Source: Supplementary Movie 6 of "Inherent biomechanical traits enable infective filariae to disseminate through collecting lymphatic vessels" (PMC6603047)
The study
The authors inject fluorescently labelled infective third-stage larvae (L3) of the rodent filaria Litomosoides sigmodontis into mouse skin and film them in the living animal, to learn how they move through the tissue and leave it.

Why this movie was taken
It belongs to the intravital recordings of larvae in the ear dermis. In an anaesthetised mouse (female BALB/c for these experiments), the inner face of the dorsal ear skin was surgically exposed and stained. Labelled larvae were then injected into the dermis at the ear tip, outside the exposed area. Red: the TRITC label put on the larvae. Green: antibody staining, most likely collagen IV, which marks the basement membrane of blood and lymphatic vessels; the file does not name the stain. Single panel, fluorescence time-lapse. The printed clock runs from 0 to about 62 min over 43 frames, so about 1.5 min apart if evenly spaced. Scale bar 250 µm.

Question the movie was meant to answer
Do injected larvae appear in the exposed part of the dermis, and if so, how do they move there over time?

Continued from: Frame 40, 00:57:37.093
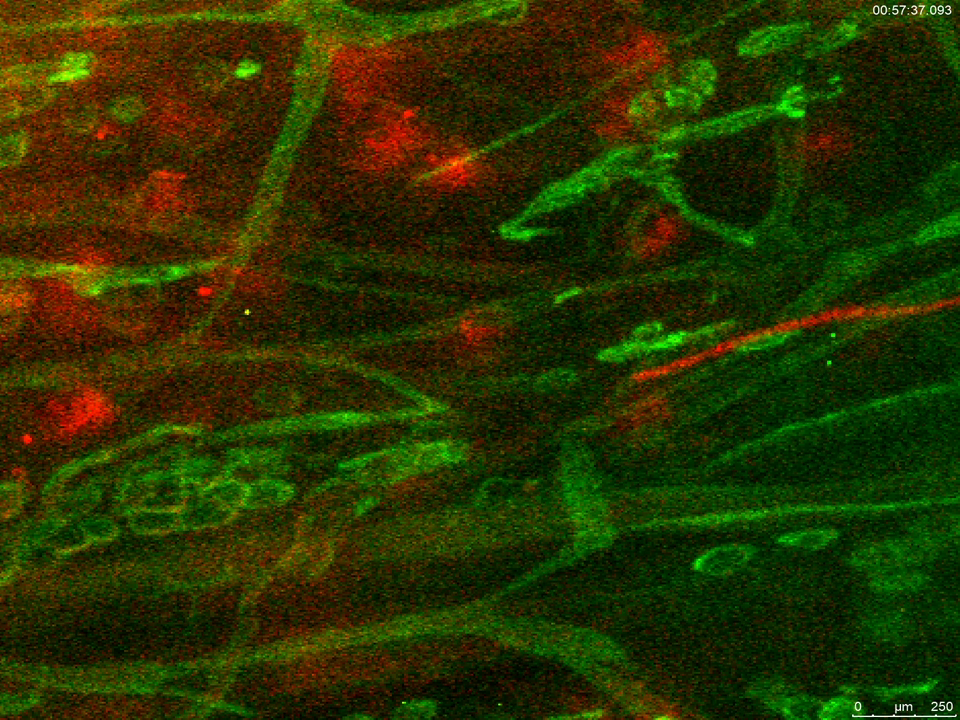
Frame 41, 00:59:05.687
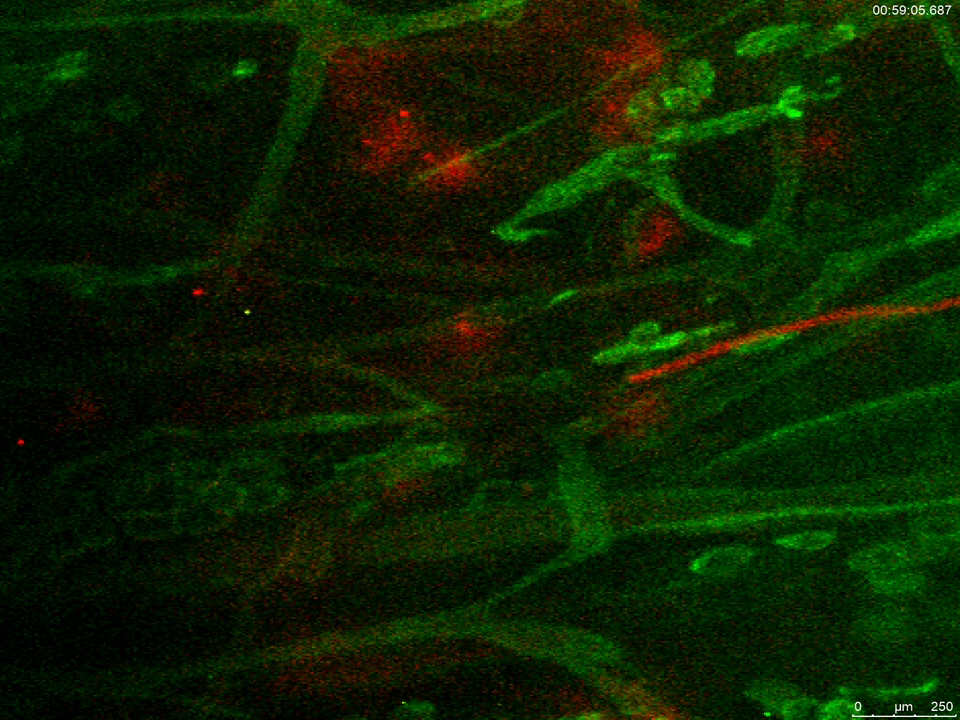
The larva remains parked, now for about 47 min. Its leading end shifts about 10 µm, but the neighbouring bright segment and the TRITC-channel specks shift by nearly the same amount in the same direction, so the dermis carried the worm and it did not crawl. Its body keeps the same smooth curve, with no kink, retreat or probing. This adds nothing to separate low muscle activity from tight confinement.

On the side away from the larva, vessel walls, the probable adipocyte cluster and the diffuse patches all fade sharply, while structures around the worm mostly hold their signal. Loss across both channels within 1.5 min is far too fast and regional for basement-membrane breakdown. The fading follows one smooth gradient toward that side, and the remaining outlines and specks stay crisp, so local loss of light is the likelier cause; tissue tilting out of focus is not excluded. The vessels that remain visible keep their courses.

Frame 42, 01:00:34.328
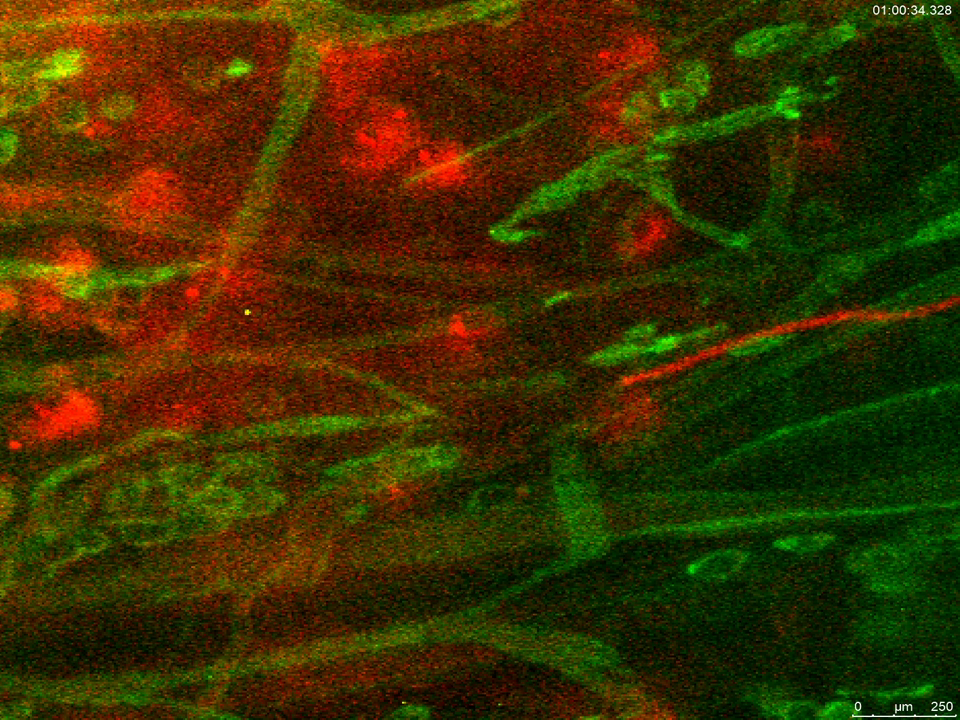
The larva is still parked, now for about 49 min. Its leading end shifts by roughly 20 µm, and the neighbouring bright segment shifts the same way by just over half as much. That leaves about 10 µm of its own, no more than jitter. Its rear visible half shows at most a slight dip, no larger than the distortion of the stained structures around it, so it is not evidence of flexing.

On the side away from the larva, vessel walls, adipocyte outlines and diffuse TRITC-channel patches all return, confirming that their basement membrane was intact. The TRITC-channel haze there comes back stronger than before the fade, so its slow rise has continued through the brief loss of signal. The adipocyte outlines and a tissue speck are also blurred as the dermis slides by more than 10 µm, so a small change in depth probably contributes. The haze could be tissue autofluorescence or free dye; label spreading from this worm is unlikely so far away, because the haze is weakest around the larva's rear.

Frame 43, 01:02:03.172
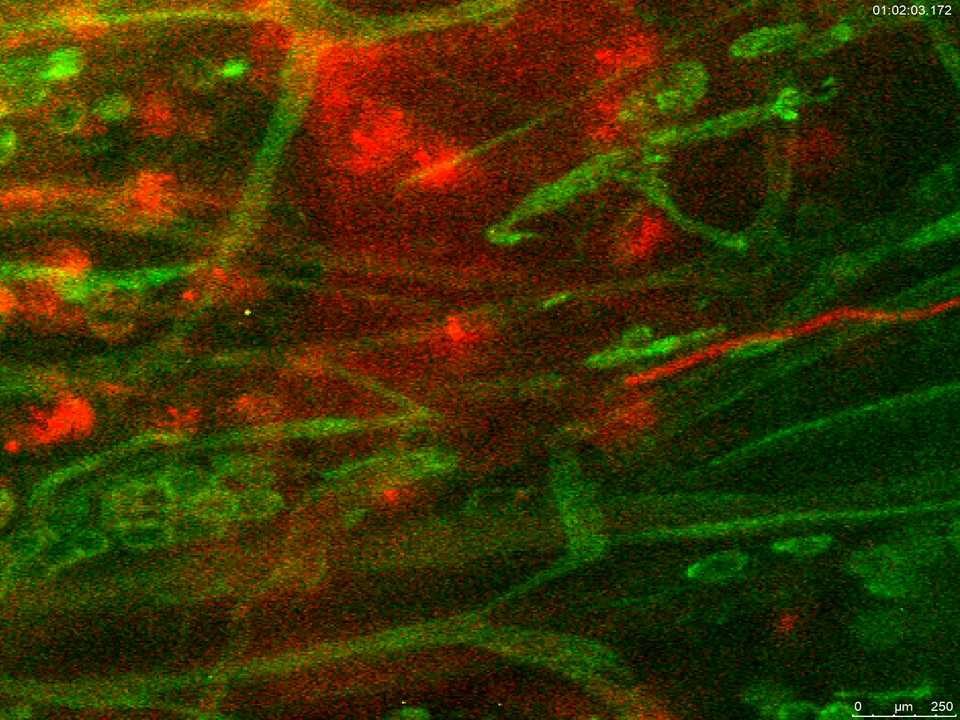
The larva ends the recording still parked, about 50 min into its pause. Its leading end may have drawn back about 20 µm relative to the neighbouring bright segment, about one body width, though that is close to the usual jitter. The rear half of its visible body forms a sharper bend, nearly 20 µm deep. The tissue jitters in this frame too, but by far too little to produce that bend, so the larva has probably flexed its body wall again. It therefore probably remains alive and capable of movement at the end, though it is not crawling.

On the side away from the larva, the broad TRITC-channel haze clears in places as compact patches and some vessel walls sharpen, and it spreads over the middle of the field. The dermis shifts by about 10 µm, so a small depth change fits better than loss of label.

Overall, one larva entered the exposed dermis, advanced quickly for the first few minutes, then held its place for most of the hour, creeping forward by only one to two body widths while its rear flexed now and then. The movie shows that it can cross this tissue, but not whether it lay in a lymphatic or why it stopped.

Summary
The ear dermis is a collagen-rich matrix crossed by blood and lymphatic vessels. A muscular filarial larva must push through it to find an exit. At 0 min the probable collagen IV stain outlines vessels and likely adipocytes, with no recognisable larva. One end of a TRITC-labelled worm enters by about 1.5 min and is clear by 3 min. By about 12 min, roughly 0.74 mm of it is visible and the rest extends beyond the field. Most of the advance came in the first few minutes, about 310 µm in the fastest 1.5 min, along the direction of neighbouring vessel-like bands. The leading end, probably the head, then stalled, and for about 50 min it stayed beside the same bright segment, creeping forward by only one to two body widths. Its front half kept to one line, while its rear half bowed sideways by 15 to 20 µm at about 37, 52–53 and 62 min. The stained tissue beside it did not move to match, so the larva was probably alive and flexing. Low activity, a blocked head or tight confinement could each explain the stop. The surrounding vessels kept their courses, so the worm did not visibly remodel its path.

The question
Partly answered. Appearance is clear: no larva is recognisable at 00:00, one end is present at 02:57, and a long, continuous worm is present from 11:49 to 62:03. Only one worm is identifiable; the compact specks move with the dermis or are not tissue. Movement is partly resolved. The larva advanced more than half a millimetre early, following its leading end along a gently curved track, then practically stopped; 20:41, 45:48 and 57:37 show nearly the same position against the neighbouring segment. The 1.5-min sampling catches single flexed postures but misses the body strokes that drive crawling. The movie does not show whether the worm lay in matrix or a lymphatic, or its route from the injection site.

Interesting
1. Fast entry followed by a long arrest with flexing. Between 20:41 and 57:37 the leading end gained only about 35 µm on the bright segment, roughly 1 µm/min, against about 3.5 µm/s in the fastest early interval. The rear still flexed, which argues against a dead worm. A lodged or tightly held front, a rest between migratory bursts, cool skin or light exposure remain possible. The authors report in their review file that imaging light could halt larvae, which moved again after a 5-min break. The arrest is well supported, its cause is not. Faster imaging, dark intervals and warming the ear would help separate these.

2. A track between stained segments. The worm runs between short bright segments already present at 0 min, so it may follow a pre-existing channel, possibly a lymphatic, or aligned collagen, nerve or muscle fibres. In this preparation collagen IV outlines initial lymphatics more completely than LYVE-1, and collecting vessels are recognised by valves and sparse muscle coverage (PMC3581585). Confidence is low. Z-stacks at higher magnification, podoplanin staining and second-harmonic imaging of collagen would test this.

3. Rising TRITC-channel haze away from the worm. It climbs severalfold from about 25 min, interrupted by a brief one-sided loss of light at 59:05. It is strongest on the far side at 60:34 and in mid-field at 62:03, when nearby adipocyte outlines also blur. The dermis slides by about 50 µm there over the same period, so tissue shifting or swelling that brings autofluorescent follicles or glands into focus is possible; light-induced autofluorescence or free dye is also possible. Confidence is high for the increase, low for its cause. Uninjected ears, spectral imaging and depth-corrected stacks would test it.

